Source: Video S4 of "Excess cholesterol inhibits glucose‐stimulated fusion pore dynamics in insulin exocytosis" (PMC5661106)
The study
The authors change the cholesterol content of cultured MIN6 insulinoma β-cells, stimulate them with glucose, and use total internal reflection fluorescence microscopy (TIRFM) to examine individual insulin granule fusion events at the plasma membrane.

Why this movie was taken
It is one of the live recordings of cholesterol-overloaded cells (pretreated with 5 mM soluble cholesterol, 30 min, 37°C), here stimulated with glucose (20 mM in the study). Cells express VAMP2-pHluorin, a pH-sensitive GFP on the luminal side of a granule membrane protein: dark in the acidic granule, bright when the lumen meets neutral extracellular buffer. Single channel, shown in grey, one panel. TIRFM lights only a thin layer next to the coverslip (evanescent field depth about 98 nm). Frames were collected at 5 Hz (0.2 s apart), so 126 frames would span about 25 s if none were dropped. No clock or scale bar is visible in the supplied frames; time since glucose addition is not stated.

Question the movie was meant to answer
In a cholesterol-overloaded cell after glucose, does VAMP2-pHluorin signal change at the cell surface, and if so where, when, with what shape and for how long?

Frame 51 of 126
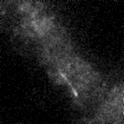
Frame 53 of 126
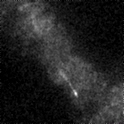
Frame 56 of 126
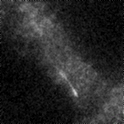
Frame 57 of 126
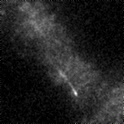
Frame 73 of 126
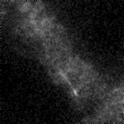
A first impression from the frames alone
One cholesterol-loaded cell shows two very different fates for exposed VAMP2. Seen: the round spot at frame 40 spreads into a broad low glow within seconds, and the notes report that its total light is kept. The line that appeared at frame 4 still holds VAMP2 in place. Inference: bulk cholesterol loading alone cannot set the outcome. Local differences such as compartment type, neck width, actin anchoring, cholesterol domains or membrane tension probably contribute. The contrast within one cell controls for expression level and imaging conditions.

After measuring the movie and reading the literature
One VAMP2 patch spreads, another stays put
In one cholesterol-loaded patch of insulin-secreting cells, probably a single cell, a granule protein exposed at one spot spread into the surface membrane within seconds, while the same protein exposed along a thin line about 9-16 µm away stayed put and faded over more than 20 seconds; the source paper already describes both outcomes.

Two limits come first. None of the proposed local causes can be tested here, because the clip has no cargo, actin, dynamin or cholesterol marker. And the contrast rests on one event of each kind in one footprint, which is probably but not certainly one cell: its two ends are joined by membrane brighter than the gap to the true neighbour (64.5 against 52.9 counts), yet a waist lies between them.

The observation itself holds. A granule that flattens into the plasma membrane lets its VAMP2 wander off; one that opens only a restricted pore keeps it. The spot that appears in frame 40 exceeds all 1500 null draws. Its sigma grows from 1.6 to about 5.5 px in 2 s. Light close in halves while light within 20 px stays level for about 4 s, then declines. This is what full fusion looks like, at about 0.22 um2/s if the paper's pixel size applies. Late width fits are unreliable and the growth is not perfectly monotonic. The line keeps a cross-profile sigma of 1.1-1.3 px from frame 4 to 110, keeps 51-71% of core light at 2 s against 23% for the spot, and fades over more than 20 s. It begins with a halo that is probably glare, though some early loss of VAMP2 is not excluded.

The inference that bulk cholesterol alone does not fix the outcome is fair but thin. The structures differ greatly in size, and a long store behind one neck would drain slowly without any local chemical difference. Elsewhere, with flicker sites removed, the S3 upper cell gave 4 spreading and 45 retained events of 58, the S3 lower region 1 and 67 of 88, and the control S1 upper cell 7 and 2 of 15; S2's two events both spread. Control coexistence is therefore weak in my counts, but the paper's own figures show it firmly. S3 retention forms one broad distribution, which counts against two discrete classes.

The paper already makes the point: both classes in both conditions, both in clusters of one cholesterol-loaded cell, tubules that stay without integrating (this line is Fig. 5B), and dynamin only at retained sites. Its Fig. S2A displays the second spot without comment. Other beta-cell work describes the same classes. Real, ordinary, already reported.

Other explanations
(a) Size, not local chemistry: a 7 um store draining through one neck must lose VAMP2 more slowly than one granule. Untested, fully compatible, needs no local difference in cholesterol or actin; about 40% as a sufficient cause.
(b) The line is not insulin granules (tubular endosome, or an edge fold). For: no cargo marker, near the cell edge. Against a fold: it lights up over its whole length within 1-2 frames. 15-20%.
(c) One continuum of retention, not two classes. For: broad S3 distribution. Against: two groups in the paper's Fig. 3D. About 40%.
(d) Two different cells. For: waist dip between the sites. Against: connection brighter than to the true neighbour. About 15%.
(e) The spot fades by re-acidification, not spreading. Against: R20 light flat for about 4 s while R6 halves. Under 5%.
(f) Noise or display artefact. Against: exceeds all 1500 null draws. Under 1%.

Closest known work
Nearest: PMC5661106 (source, opened). Same probe, cells and treatment; reports both fates, their coexistence in single cells, changed proportions with cholesterol, and a local dynamin correlate. Left as new: only that spot 2 of Video S4 occurs in the same footprint as the Fig. 5B line and spreads. 
PMC8083903 (opened, passages): VAMP2-pHluorin in INS-1; full fusion 80%, kiss-and-run 15%, kiss-and-stay 5% of 150 events in 10 cells. Differs: high potassium, high-glucose culture, no tubules. 
PMC6557626 (opened, passages): full fusion and restricted-pore 'flash' events (about 40% in control); local amisyn and dynamin-1 recruitment is in its abstract. Differs: cargo label, cAMP. 
PMC3913683 (opened, passages): synaptic-like microvesicles in beta cells; notes that pHluorin constructs diffuse after fusion. 
PMC4217495 and PMC3843139: search openings only.

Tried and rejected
Display offset or gain (corrected). Noise. Drift or defocus of the line (width constant). Membrane diffusion as the main source of the early halo (too fast, also outside the footprint). My first split of S1 and S3 cells by image row was wrong and is replaced by outlines; the earlier statement that the S3 lower cell had no spreading event is withdrawn (1 found). S1/S3 counts as a cholesterol effect: rejected, different cells and a permissive detector. Two-exponential fit of the line: fast term meaningless.

